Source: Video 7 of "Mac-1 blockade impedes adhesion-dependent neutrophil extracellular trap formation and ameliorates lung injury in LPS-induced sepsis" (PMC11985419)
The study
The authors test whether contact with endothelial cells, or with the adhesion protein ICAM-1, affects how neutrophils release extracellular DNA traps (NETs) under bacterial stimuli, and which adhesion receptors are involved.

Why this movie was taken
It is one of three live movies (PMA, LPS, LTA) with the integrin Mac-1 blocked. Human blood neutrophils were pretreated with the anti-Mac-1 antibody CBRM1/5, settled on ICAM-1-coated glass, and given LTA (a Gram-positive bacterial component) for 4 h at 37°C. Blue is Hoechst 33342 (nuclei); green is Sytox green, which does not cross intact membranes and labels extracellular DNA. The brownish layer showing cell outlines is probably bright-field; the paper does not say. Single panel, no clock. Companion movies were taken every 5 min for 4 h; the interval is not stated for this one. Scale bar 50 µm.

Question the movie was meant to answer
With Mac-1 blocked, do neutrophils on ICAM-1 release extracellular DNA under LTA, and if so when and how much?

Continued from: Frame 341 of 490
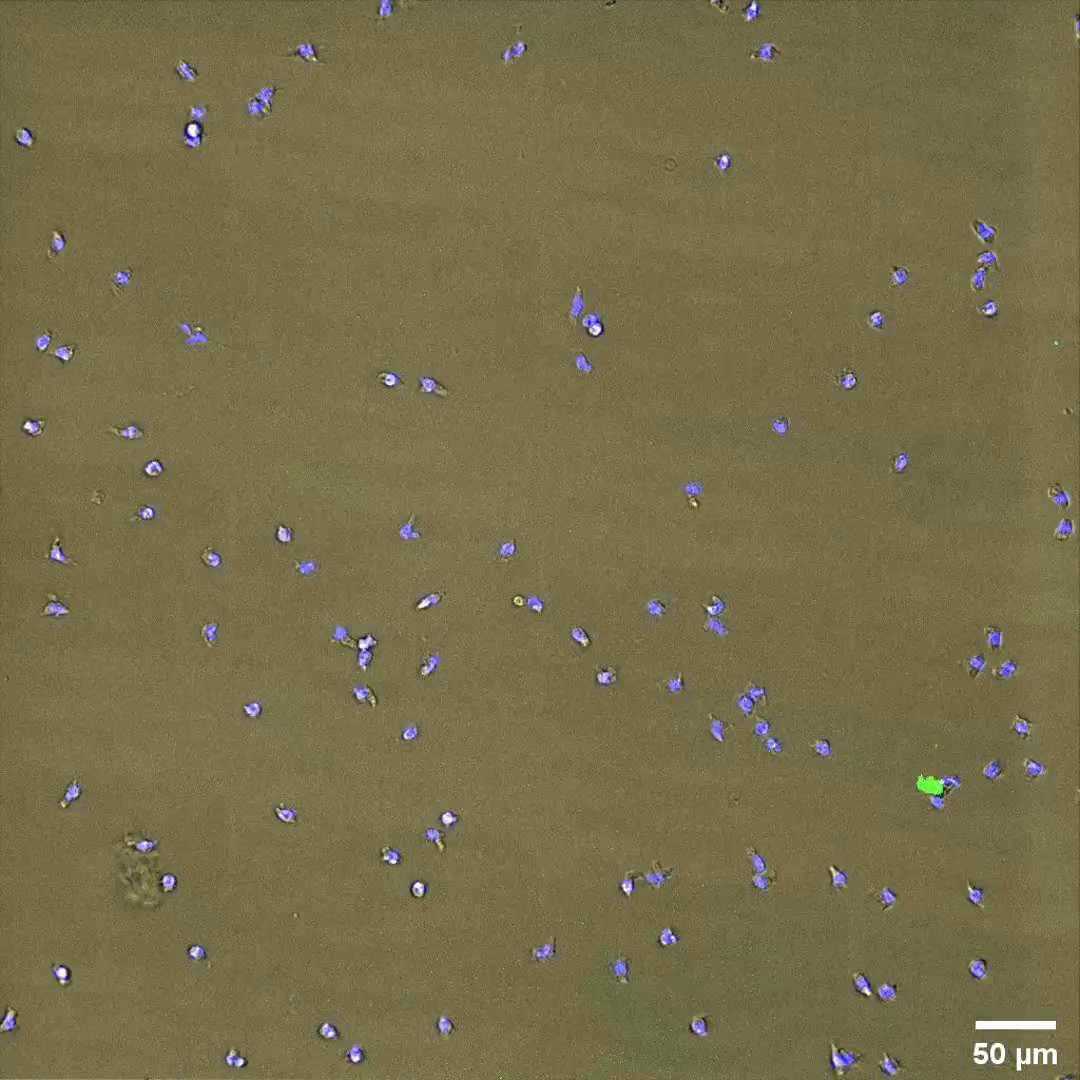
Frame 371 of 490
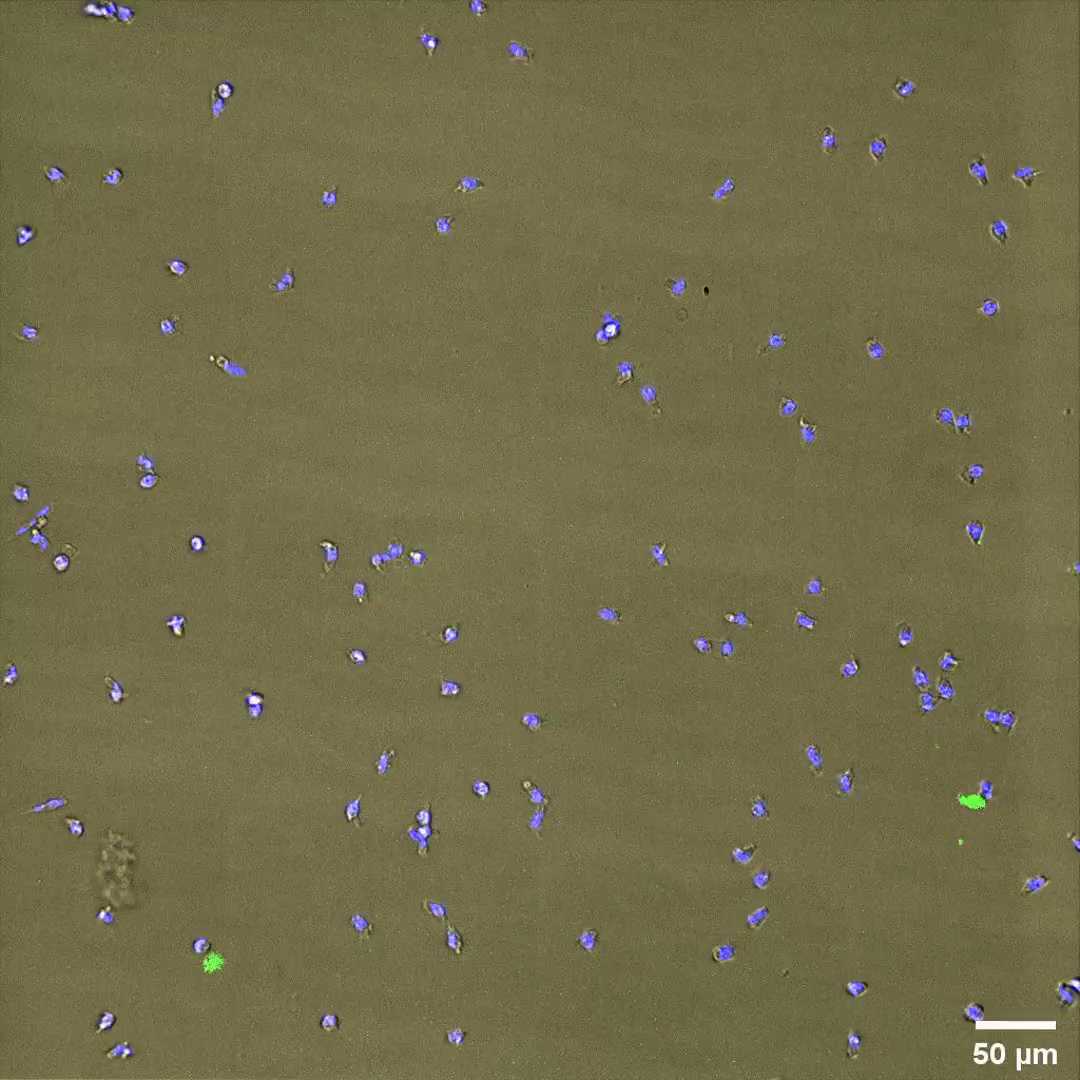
One neutrophil is probably towing the extracellular DNA body after all. Over three new images (to about 185 min if sampling is every 5 min), the body turns back toward its contacting side and advances roughly 15, 10 and 10 µm. A neutrophil touches its leading rim each time and is still there when the path bends, although I cannot prove it is the same cell. The body stretches behind that contact, then shortens, leaving a small Sytox-positive piece about 30 µm away, as soft chromatin tearing under traction would.

A second Sytox-positive body appears on the far side of the field, near the rough patch. It lies roughly 120 µm away in the next image, too far for typical neutrophil crawling, so it is probably floating debris or a dead cell, though a crawling cell dying between images, or two separate bodies, cannot be excluded. It then shifts only about 25 µm with a neutrophil beside it, perhaps because it has been caught.

That neighbour keeps a compact nucleus, as do the other neutrophils, so neither body shows clear NET formation by resident cells.

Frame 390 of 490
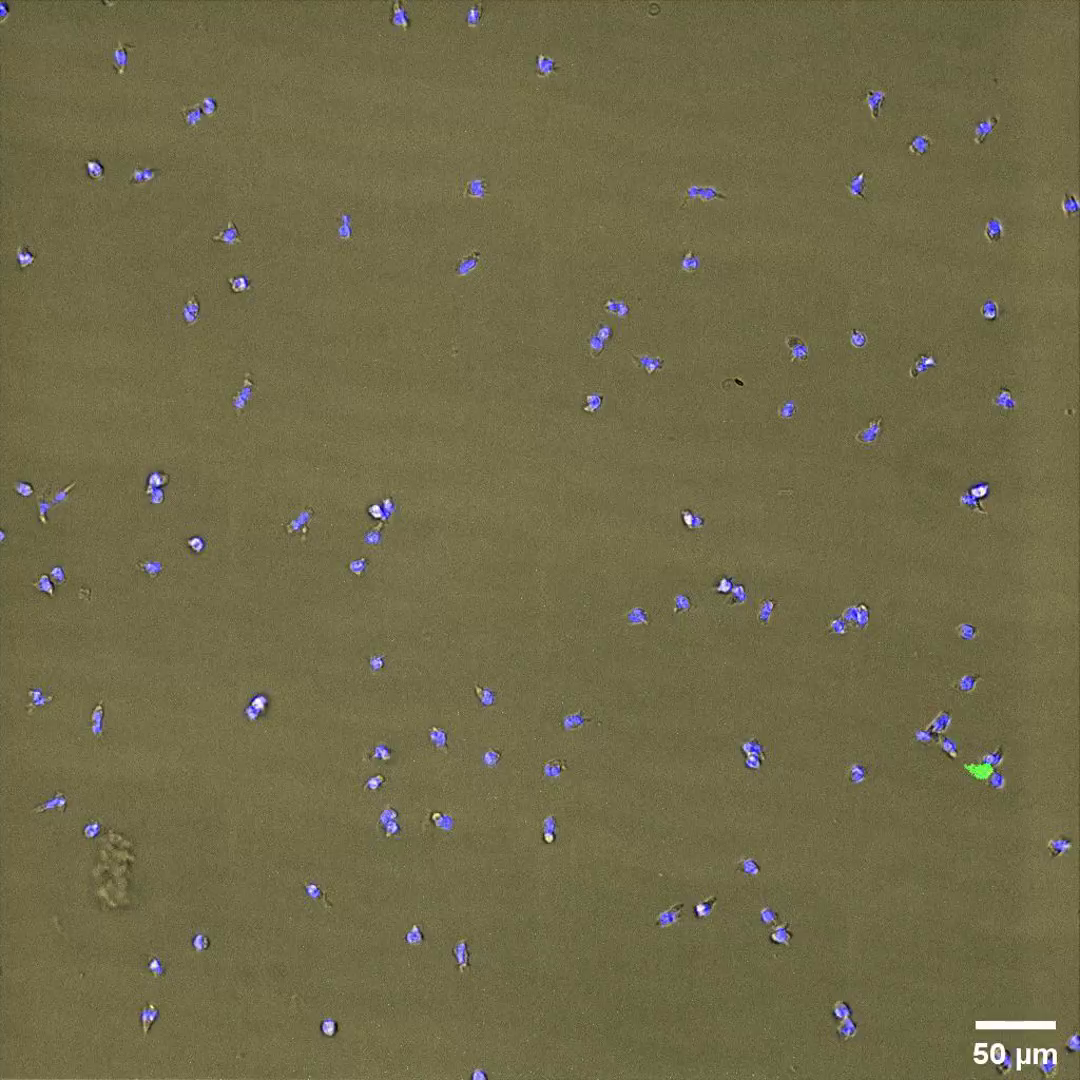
The neutrophils are still handling the extracellular DNA at its edges, and three hours into LTA none visibly adds to it. In the one new image (about 190 min if sampling is every 5 min), the main Sytox-positive body has moved roughly 20 µm, turning off its previous course. Two neutrophils now press against one flank, one of them on the side it has moved toward. The other flank tapers toward a trio of cells, the nearest about 10 µm off. Traction on both flanks could draw soft chromatin into this shape, though no strand is visible. The small shed piece is gone, but the body is not clearly larger, so rejoining, uptake or floating away all remain possible.

The second Sytox-positive body has also vanished, and the neutrophils left in that area have compact, Sytox-negative nuclei. It was therefore not held firmly, as I had suggested; a loose, floating body is likelier than a NET anchored where a cell died. The other neutrophils keep moving and regrouping, intact.

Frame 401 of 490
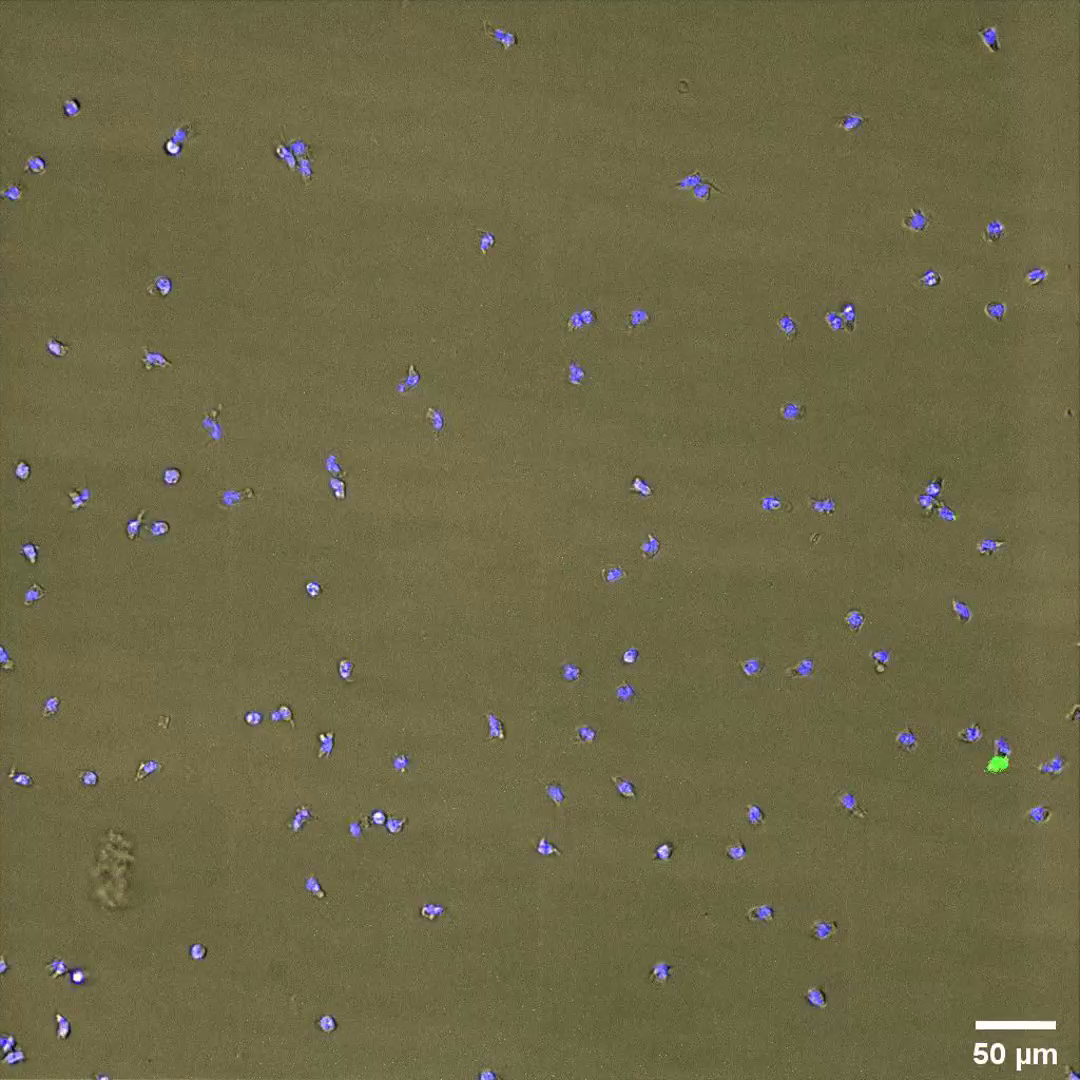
Neutrophils at the leading rim probably still steer the extracellular DNA body, and the apparent pull from the opposite side has ended. In the first of two new images (to about 200 min if sampling is every 5 min), the body advances roughly 10 µm, with a short row of about three neutrophils trailing away from its leading end. The opposing trio no longer borders it, and its taper is blunter. By the second image the row has broken up; one neutrophil remains at the rim, and the body shifts only about 7 µm toward that side.

The body is now rounder and, if anything, smaller, about 14 µm across, so the earlier taper was probably soft chromatin under tension that has since recoiled. Loss of material is possible, but no fragment lies beside it.

Well away from it, one moving neutrophil bears a faint Sytox-positive point, only a few micrometres across, at its edge in both images, while its nucleus stays compact and Sytox-negative. It is probably a scrap of extracellular DNA stuck to the cell or being taken up, and too small for a NET.

Elsewhere, neutrophils regroup and separate, still Sytox-negative, so more than three hours of LTA has not visibly triggered NET release by resident cells.

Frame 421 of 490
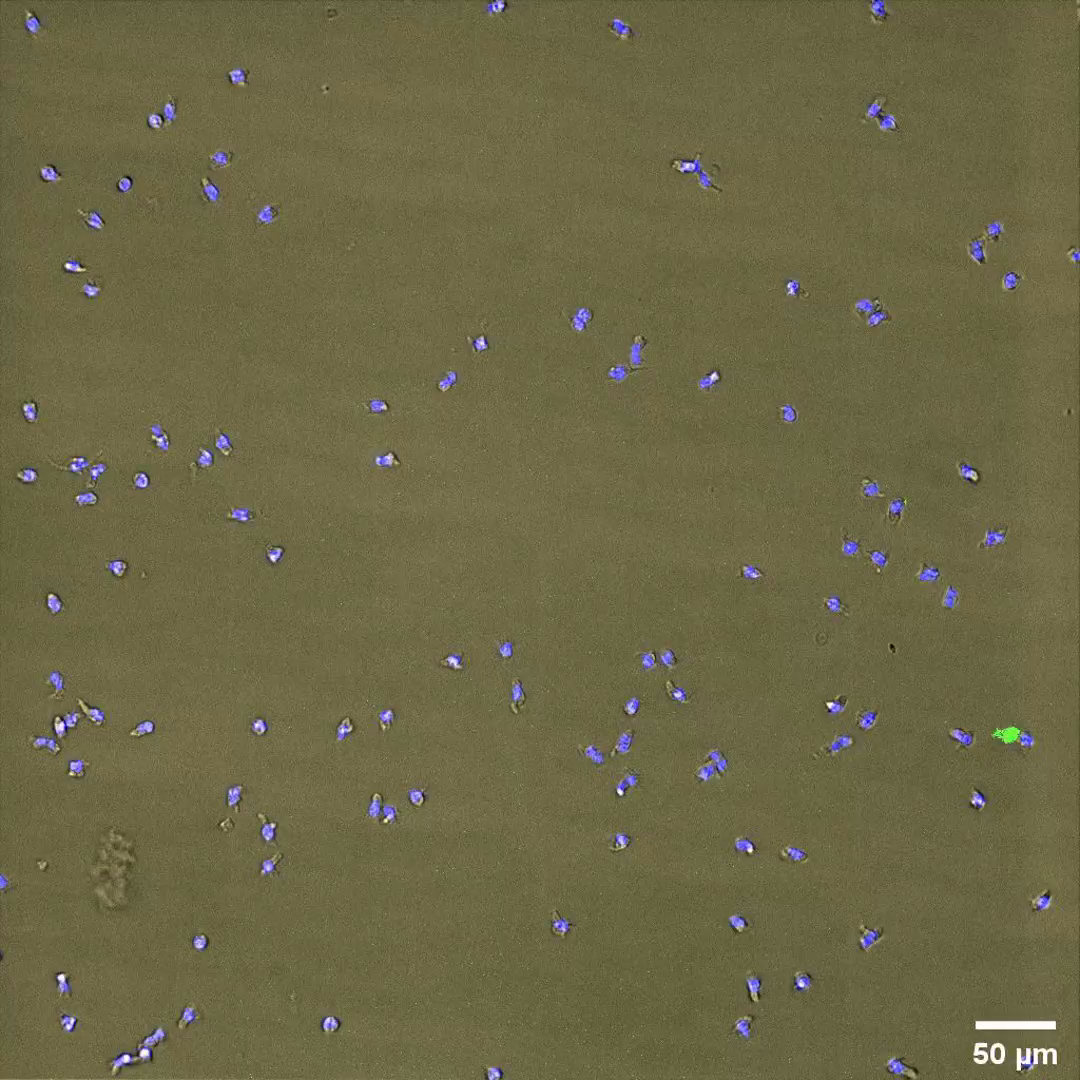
One crawling neutrophil is probably steering the extracellular DNA body, because the body changes course as the contact moves around its rim. Two new images bring the movie to about 210 min if sampling is every 5 min. A neutrophil first touches the body's leading upper edge, then its upper right, then its right side. The body advances roughly 10 µm and then a little less, bending toward each new contact, although I cannot prove it is the same cell. The rough patch stays put meanwhile, which argues against whole-field drift.

The body lengthens to about 20 µm and its trailing edge frays, with another neutrophil some 20 µm behind. Soft chromatin drawn out under traction would look like this. It could also be loosening or spreading, but no substantial new Sytox-positive material appears.

Elsewhere, several neutrophils round up and look bright in one image, and a small cluster forms. Both are gone by the next, so these were probably passing shape changes and contacts, not death. Their nuclei remain compact and Sytox-negative.

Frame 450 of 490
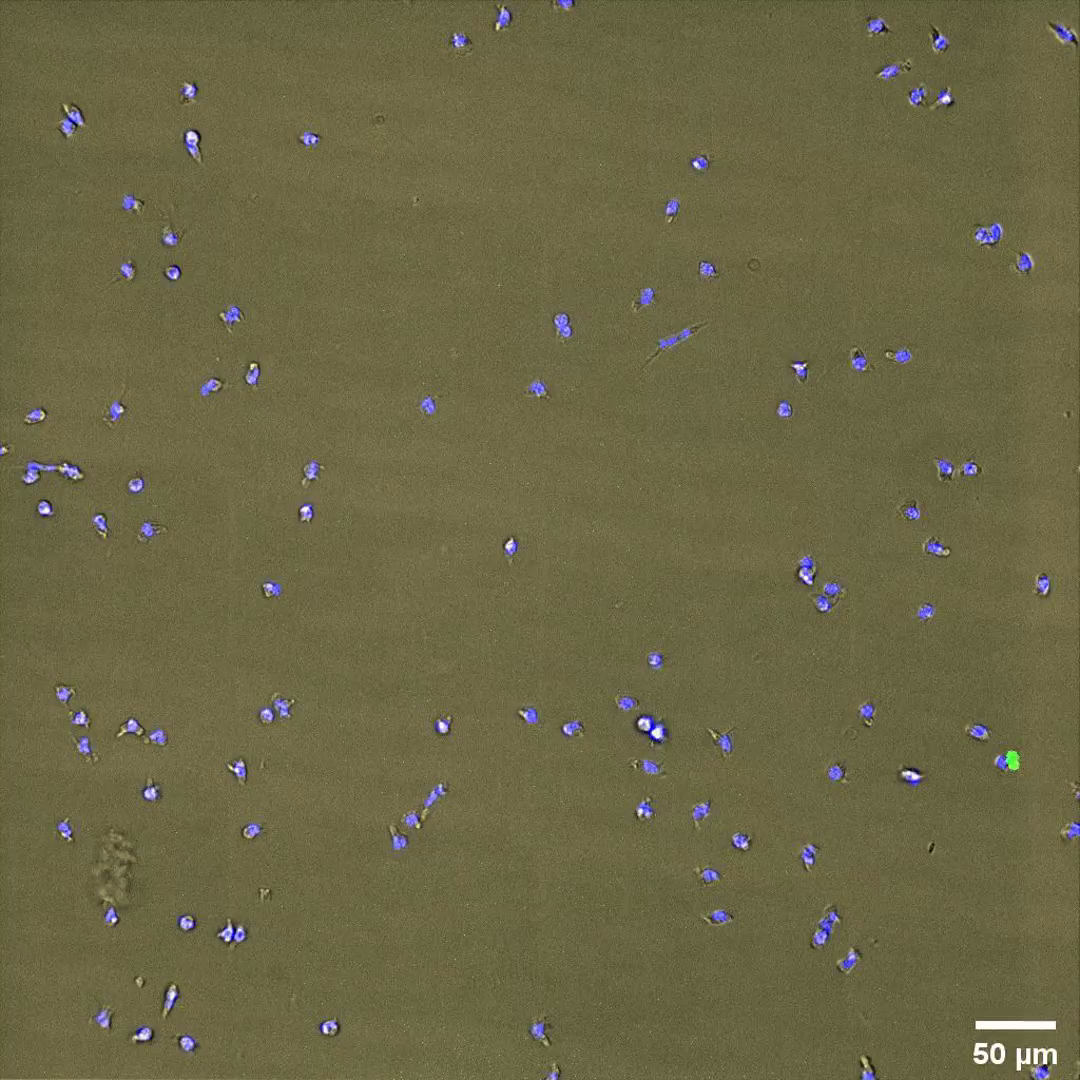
Neutrophils probably still pull on the extracellular DNA body, but different cells seem to take turns, so my last note leaned too far toward a single steering cell. Two new images bring the movie to about 220 min if sampling is every 5 min. The body first moves nearly 20 µm, with two neutrophils pressed against its leading side. They then leave, one neutrophil touches the opposite rim, and the body hardly moves, about 3 µm, too little to show a pull either way.

The Sytox-positive body is now smaller, about 9 by 12 µm, with no frayed edge or fragment beside it. Compaction, uptake or digestion could explain this, as could a piece leaving between images.

Two touching neutrophils elsewhere look round and very bright, probably because they are rounded up or loosely attached; dying is possible, but Sytox is still excluded. One cell near the top is drawn out thinly with a stretched, Sytox-negative nucleus, as expected of a motile cell with a stuck rear. No resident neutrophil visibly releases DNA.

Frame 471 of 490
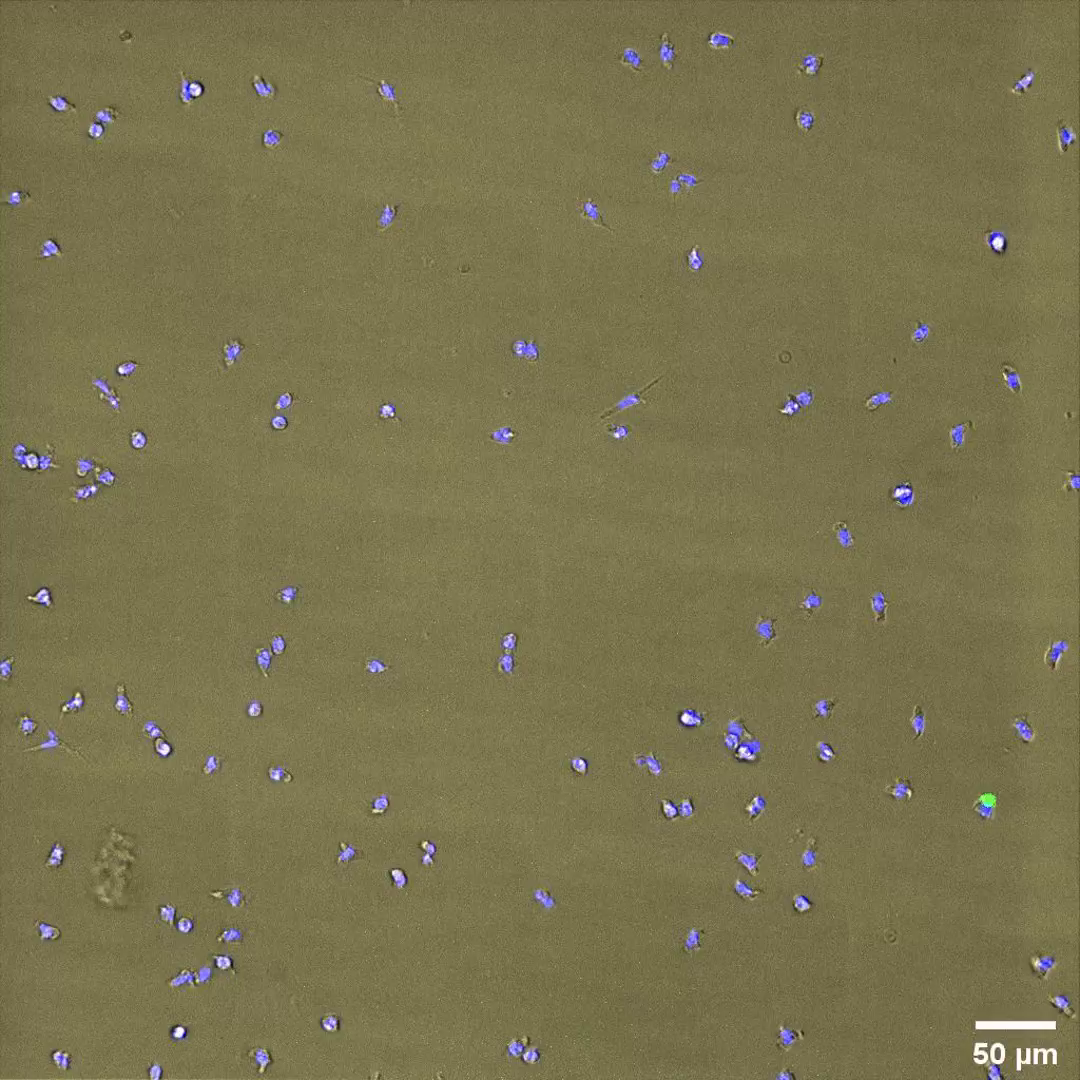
Neutrophils are probably hauling the shrunken extracellular DNA body again, and nearly 4 h into LTA no cell visibly adds a NET. Three new images (to about 235 min if sampling is every 5 min) show steps of roughly 17, 14 and 9 µm. A neutrophil is at the lower rim first, then at the lower right, then underneath. Each step heads toward the rim that a neutrophil had been touching one image earlier: first back toward the cell left there at the end of the last interval, then downward, then to the lower right. That order, contact first and movement after, is what traction by a cell stuck to chromatin would give, though it may not be the same cell.

In one image Sytox and Hoechst overlap at the touching nucleus, but that nucleus is distinct again in the next. This was probably overlying DNA or glare rather than a dying cell. The body lengthens, then rounds up to about 10 µm, with no clear growth.

The very bright pair is gone, leaving no Sytox-positive remains, which argues against death there. Other bright, rounded neutrophils now appear, also Sytox-negative, while a row of four or five forms and disperses.

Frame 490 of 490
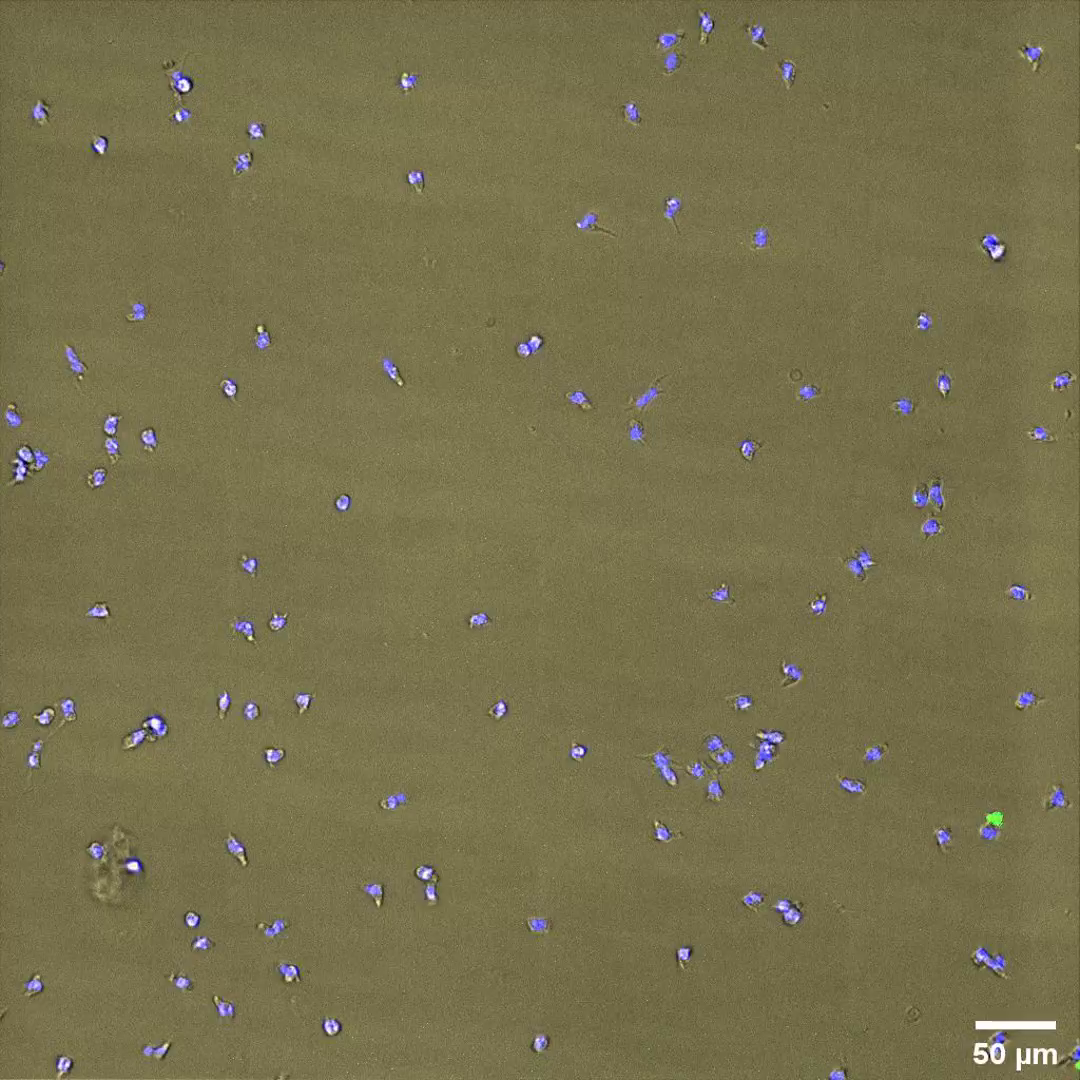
At about 240 min, if sampling is every 5 min, neutrophils remain motile and largely intact, with no clear NET formed by a resident cell. In the one new image, the main Sytox-positive body has moved roughly 12 µm toward the neutrophil below it, which keeps a distinct nucleus. Its rim is more lobed but the mass is hardly larger, so towing of existing sticky chromatin still fits best. A sliver of Sytox signal at the lower right edge of the field is cut off, so I cannot tell a dying cell from floating DNA.

Two neutrophils now touch the rough patch, and a loose group of about nine gathers elsewhere, still Sytox-negative. Two of the bright, rounded cells are gone without Sytox-positive remains, which favours a passing state over death.

Over the movie, LTA with Mac-1 blocked produced sustained crawling but little exposed DNA. Without an unblocked control here, this cannot show that the block prevented NETs.

